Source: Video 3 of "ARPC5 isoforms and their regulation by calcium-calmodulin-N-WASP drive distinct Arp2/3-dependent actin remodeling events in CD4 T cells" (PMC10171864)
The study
The authors use human CD4 T cells, mainly the Jurkat line, to test how the actin-nucleating Arp2/3 complex contributes to actin polymerization in the nucleus and in the cytoplasm when T cells are activated.

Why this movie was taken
It is the drug-treated counterpart of a solvent (DMSO) control movie. Jurkat T cells stably expressing nuclear lifeact-GFP (gray), a reporter of F-actin that labels the nucleus and also cytoplasmic F-actin, were pretreated with the Arp2/3 inhibitor CK869 and plated on poly-lysine-coated glass. Raji B cells, loaded with the superantigen SEE and stained with a deep-red cell dye (magenta), were dropped on during imaging; SEE links B cells to the T cell receptor and activates the T cells. Single panel, live spinning-disk confocal. The printed clock runs from 00:00 to 25:00, apparently min:s; the paper gives the frame interval as 70 s in one place and 30 s in another. Scale bar 10 µm.

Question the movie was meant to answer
In CK869-treated T cells, does the F-actin signal in the nucleus or at the cell edge change when B cells arrive and make contact, and if so, when and where?

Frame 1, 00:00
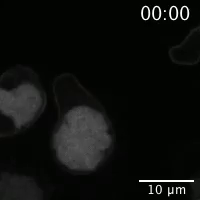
These are resting Jurkat T cells, their Arp2/3 already exposed to CK869, waiting for an antigen-presenting partner. No dye-labelled B cell is in view, so this is the baseline. Normally, SEE bridges MHC class II on a B cell to the T cell receptor. Calcium and kinase signalling then drive actin assembly in two places: beneath the contact, where Arp2/3 builds branched networks that spread the synapse, and in the nucleus, where short-lived filaments form. The experiment asks which of these responses survives when Arp2/3 is inhibited.

The central cell's nucleus, about 10 µm across, is filled with an even, finely mottled lifeact signal and no distinct filaments. Much of this is probably reporter unbound or bound to monomeric actin, since a nuclear-targeted lifeact accumulates there anyway; new filaments would have to stand out above it. Its neighbour has a deeply indented nucleus with one small bright spot, too little to call a filament.

The cytoplasm is nearly empty of signal, bounded by a thin, faint actin cortex. The central cell extends a smooth, blunt lobe without a ruffled, actin-rich edge. That fits Arp2/3 inhibition, but an unstimulated cell could look similar, so only the control can separate drug from rest.

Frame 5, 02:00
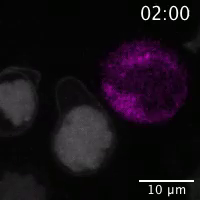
The antigen signal has now arrived: between 01:00 and 02:00 a SEE-loaded Raji B cell settles beside the central T cell, near where its cytoplasmic lobe meets the nucleus. The B cell is still round, its dye concentrated in cytoplasm around a large, dim nucleus. The two cells lie close enough to be touching, but neither has flattened into an interface, so receptor engagement is at most just beginning. The T cell's nuclear lifeact remains diffuse, without filaments, and its cortex facing the B cell has not thickened.

CK869 has not frozen the T cells. By 01:00, before the B cell appeared, the neighbour had begun pushing out a thin-walled protrusion, which by 02:00 is an angular flap outside a second faint contour. That could be a bleb, membrane lifted off the cortex by myosin-driven pressure, which needs no branched actin; a thin fold remains possible. Its nucleus also changes outline, probably through cell movement or rotation.

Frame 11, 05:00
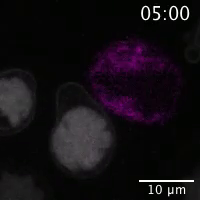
The B cell and the central T cell are now settling into an actual contact. Between 03:00 and 05:00 the B cell shifts toward its partner and loses its roundness, and its facing side flattens along the slope from the T cell's lobe to its nucleus. Adhesion, probably including SEE bridging MHC class II to the T cell receptor, could hold this interface, but the shape alone does not prove that the receptor is signalling.

So far the T cell shows no actin response. Its cortex along the contact stays as thin and faint as elsewhere, and the lobe shortens slightly rather than spreading over the B cell, as expected if Arp2/3-built branched actin is blocked. Its nuclear lifeact remains diffuse, without filaments. In other work nuclear filaments appear within minutes of stimulation, but weak engagement could also explain their absence.

The neighbour's angular flap is absorbed into a rounded edge by 05:00, compatible with a retracting bleb, though a fold could do the same.

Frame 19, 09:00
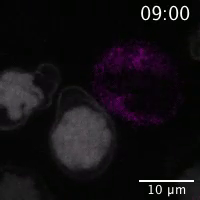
The neighbouring T cell, which does not touch the B cell, is now blebbing, while the central T cell shows a first small change along its contact. The neighbour raises a small bud at 07:00, inflates it into a smooth dome about 3 µm long by 08:00, and has a larger, rounded bulge beside the central cell's lobe by 09:00. This strengthens the earlier bleb reading: cytoplasmic pressure probably lifts the membrane, and the lifeact rim suggests actin is rebuilding a cortex beneath it, perhaps through formins, since Arp2/3 is inhibited. In other T cells, lowering Arp2/3 activity favours blebs over lamellipodia (PMC7028084, PMC13170354). Its nucleus becomes more lobed and pushes toward the bulge, probably carried or squeezed by the same flow.

In the central cell, lifeact along the flank facing the B cell grows clearer from about 08:00, and by 09:00 a second contour lies just inside the outer one there, while the cortex on the far sides stays the same. This could be modest actin assembly by formins or residual Arp2/3, but membrane folding as the lobe shrinks would look alike. The lobe does not spread over the B cell, and the nucleus shows no filaments about seven minutes after arrival.

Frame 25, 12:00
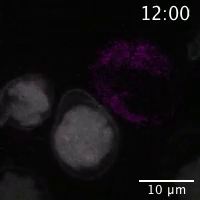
The neighbouring T cell turns its bleb into a forward surge, then partly withdraws, while the central cell's contact layer strengthens slightly without any nuclear response. By 10:00 the neighbour's nucleus has poured into the space the bleb had opened, becoming an elongated shape with a blunt leading end. By 11:00 the nucleus is compact and rounded, its front about 1.5 µm farther back and the cell's rear narrowing behind it; by 12:00 it is indented again on that side. The brighter lifeact streak along the rear-side cortex at 10:00 suggests local actin bundling. Myosin contraction there probably drives cytoplasm and nucleus forward, as in bleb-based motility elsewhere, which needs no Arp2/3 networks. The nuclear profile shrinks by about 30% at 11:00, so part of the change is rotation or movement out of the optical plane.

The central cell's lobe does not spread. Along the B cell its cortical lifeact is now roughly a quarter to a third stronger than before 08:00, with the second inner contour still present, while its far-side cortex is unchanged. That is a small, local change, compatible with Arp2/3-independent actin or a compacting fold, and far short of an actin-rich sheet. Its nucleus shows only tiny specks about ten minutes after B-cell arrival. In the solvent-control movie, filaments are distinct two minutes after arrival, so slow recruitment is now a weak explanation, though poor receptor engagement remains possible.

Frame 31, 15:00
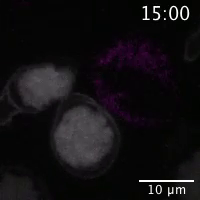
The neighbouring T cell repeats its bleb-then-nucleus cycle, its front now moving in the direction of the B cell. Its nucleus elongates by 13:00 and is rounded again by 14:00, when a thin-rimmed bulge without nuclear signal opens ahead of it, against the central cell's lobe. Within the next minute the nucleus fills that space, while the rear narrows to a tail edged by clearer lifeact lines. This repeat strengthens the bleb-motility reading: rear contraction probably drives cytoplasm and then the deformable nucleus into the bulge, using cortical actin that does not need Arp2/3. A gap of 3-4 µm still separates it from the B-cell dye, so its direction could be chance or attraction rather than contact-triggered.

The central cell stays in place against the B cell. The inner contour present beside the contact since 09:00 is again distinct near the base of the lobe at 15:00, and lifeact along that flank stays stronger than before 08:00. A fold, or a thin layer of actin built without Arp2/3, could give this; it is not a broad, spreading synapse. The neighbour now touches the lobe and may help flatten it. The central nucleus remains diffuse about 13 minutes after B-cell arrival, again without filaments.

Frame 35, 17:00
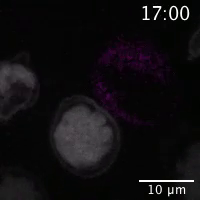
The neighbouring T cell reverses without having touched the B cell, so its previous advance was a temporary excursion. Its front withdraws about 4 µm by 16:00, when the cell is a compact sphere joined to its tail by a neck edged with clearer lifeact, and about 2 µm more by 17:00. The tail probably stayed stuck to the poly-lysine while myosin contraction pulled the body back toward it, with no need for Arp2/3. The nucleus folds around a cytoplasmic pocket and then caps the far side, showing how deformable it is; the smaller 16:00 profile may partly reflect a focus change. A thin, pointed protrusion appears by 17:00.

The central cell has nearly lost its lobe, shortening from about 19 µm at the start to 16 µm. Along the B cell it keeps a narrow lifeact layer, about a third stronger than before 08:00, while the far-side cortex has not gained. Membrane compacted as the lobe collapsed and actin assembled by formins are both possible. Its nucleus gains shallow notches on the contact-facing side, perhaps pressed by organelles or by rotation, but still shows no filaments about 15 minutes after B-cell arrival.

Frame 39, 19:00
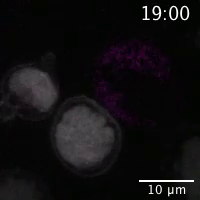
The neighbouring T cell swings back toward the central cell: it shuttles back and forth on a stuck or slow tail rather than migrating steadily. Its front advances about 3 µm by 18:00, then under 1 µm by 19:00, stopping next to the central cell's cortex. Behind it, a narrow, lifeact-edged neck still joins body to tail, where myosin contraction probably squeezes cytoplasm forward. Its nucleus leads, wrapped around a cytoplasmic pocket; brighter patches and an edge line within it probably come from folding, not new filaments. The pointed protrusion is gone by 18:00, and a blunt, faint finger about 3 µm long appears by 19:00, probably another bleb-like extension.

The central cell keeps its B-cell contact and its rounded shape, about 16 µm long, so lobe retraction has largely stopped. The slightly strengthened lifeact layer persists along the contact but neither spreads nor keeps building. A short-lived burst of actin would have faded by now, so a stable fold or a slowly renewed cortex fits better. Its nucleus stays notched near the contact, without filaments, about 17 minutes after B-cell arrival.

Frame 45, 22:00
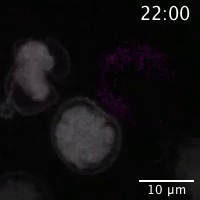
The neighbouring T cell now turns the finger seen at 19:00 into a new front and pours its nucleus into it. By 20:00 the finger is longer and broader-based, and a second small protrusion with a clearer lifeact tip points toward the central cell. Only the first takes over, inflating into a dome by 21:00 as the nucleus noses into its base. By 22:00 the nucleus is about 11 µm long, bent and indented, and another bulge, thin-rimmed and about 3 µm wide, opens on the side facing the B cell. Competing blebs probably relieve pressure from rear contraction, so direction follows whichever cortex yields. That explains the shuttling and needs no Arp2/3. It remains about 5 µm from the B-cell dye.

The central cell is nearly static. Its contact-side cortex looks slightly rougher at 22:00, but the lifeact along the whole contact is no stronger than at 17:00, so this is texture within the layer already there rather than a new burst of assembly. That layer still does not spread over the B cell. Its nucleus shows no filaments about 20 minutes after B-cell arrival.

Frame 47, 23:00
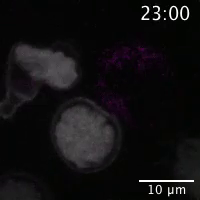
The neighbouring T cell pours into the bulge that opened at 22:00 on its B-cell-facing side. Within a minute its nucleus swings into that space, its leading end advancing about 4 µm and nearly reaching the cell's thin front rim. The lower lobe facing the central cell withdraws, and the rear narrows to a cone, with clearer lifeact along its edges and the neck leading into the tail. Rear contraction probably drives this flow, supporting the idea that competing blebs set direction without Arp2/3. The bands inside the nucleus look like folds rather than filaments. The front is now about 3 µm from the B-cell dye, but given its earlier reversals, attraction remains unproven.

The central cell holds its contact, about 21 minutes after B-cell arrival. The contour there is smoother than at 22:00, but the lifeact layer keeps the same strength, still above its early level. It is therefore stable rather than pulsing, and remains confined to the flank instead of fanning out over the B cell. The notched nucleus remains without filaments.

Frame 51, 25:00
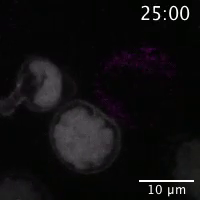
The neighbouring T cell gives up the bulge it entered at 23:00, another temporary excursion. By 24:00 its nucleus has compacted around a rear cytoplasmic pocket, while a thin-rimmed bleb rises on the side away from the central cell. By 25:00 that bleb is gone, the nucleus is a crescent whose leading edge lies about 3 µm farther back than at 23:00, and a fainter bulge faces the B cell across a gap of a few micrometres. Lifeact still lines the neck, where myosin contraction probably drives this cycling without Arp2/3.

The central cell ends about 23 minutes after B-cell arrival with its contact intact and a narrow lifeact layer still along it. A short inner contour curves into a nuclear notch there, resembling a fold, though cortical actin near an organelle is possible. Its nucleus is more deeply notched, without filaments, and its overall signal is only about 7% lower than at the start, so fading reporter does not explain their absence. In the solvent-control movie a T cell builds nuclear filaments and wraps lifeact-rich sheets around its B cell. The treated cell does neither, which fits Arp2/3 inhibition, although one contact cannot exclude weak receptor engagement.

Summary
Normally, SEE on a B cell engages the T cell receptor, and signalling drives Arp2/3-built actin beneath the contact and short-lived filaments in the nucleus. Here Arp2/3 was inhibited before contact. The Raji cell arrived beside the central T cell by 02:00, flattened against it by 05:00 and stayed to 25:00. The T cell did not spread over it. Its cytoplasmic lobe retracted, shortening the cell from about 19 to 16 µm by 17:00, and its nuclear lifeact stayed diffuse while the nucleus became notched. Along the contact, cortical lifeact rose by roughly a third between 08:00 and 12:00 and stayed there as a narrow, partly double layer, while the far-side cortex did not.

A neighbouring T cell without visible B-cell contact remained highly motile. From 07:00 it repeatedly raised thin-rimmed blebs, its nucleus often moved into the new space (10:00, 15:00, 23:00), and it retracted again (11:00, 16:00-17:00, 24:00-25:00) while a narrow neck held it to its tail. Myosin-driven pressure acting on a yielding cortex probably powers this cycle without branched actin. CK869 therefore did not leave the cells inert.

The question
Largely answered for this one contact. In the nucleus: no filaments from arrival at 02:00 to 25:00, and the signal's texture hardly changed. In the solvent-control movie, filaments are distinct at 04:00, two minutes after the B cell appears, and nuclear contrast nearly doubles by 05:00, so such filaments can be seen with this reporter. The companion movies on a stimulatory surface agree: filaments fill the control nucleus but not the CK869 nucleus.

At the cell edge: the response was weakened rather than wholly absent. The treated cell gained only a narrow layer along the contact from about 08:00, whereas the control sent lifeact-rich sheets around its B cell from about 06:00. Formin-built or residual Arp2/3 actin, or membrane folded as the lobe shrank, could make this layer. On the stimulatory surface the CK869 cell still spread with spikes and thin sheets, so the drug does not abolish cytoplasmic actin. Limits: one cell per condition, display settings that differ, receptor signalling not measured, and possible bursts between the one-minute images or outside the optical plane.

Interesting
1. The neighbour's nucleus repeatedly follows blebs while the tail stays put. Cortical weakness may set direction, with adhesion preventing net travel. T cells with reduced or inhibited Arp2/3 also bleb (PMC7028084, PMC13170354). I am confident of the cycling, moderately so of the mechanism. Blebbistatin or ROCK inhibition, a myosin reporter and a less adhesive surface would test it; the one DMSO cell on poly-lysine shows no comparable blebbing, but more are needed.

2. The central cell loses its lobe, mostly between 00:00 and 17:00. This could be a receptor-triggered stop response, failure to maintain polarity without Arp2/3, or, from 14:00, pressing by the neighbour. Rounding is clear, its cause is not: only about a minute precedes contact. Calcium imaging, Raji cells without SEE, isolated cells and longer baselines would separate these.

3. The contact-side lifeact layer and the nuclear notches facing it (17:00-25:00) develop on the same side. The centrosome and its organelles may be moving toward the synapse and indenting the nucleus, which would imply signalling despite poor actin assembly; elsewhere centrosome reorientation depends on formins, while Arp2/3 controls synaptic actin (PMC3708132). Confidence is low, because folds or rotation could give both. A membrane dye, a formin inhibitor, and centrosome, Golgi and lamin markers in three dimensions would test this.

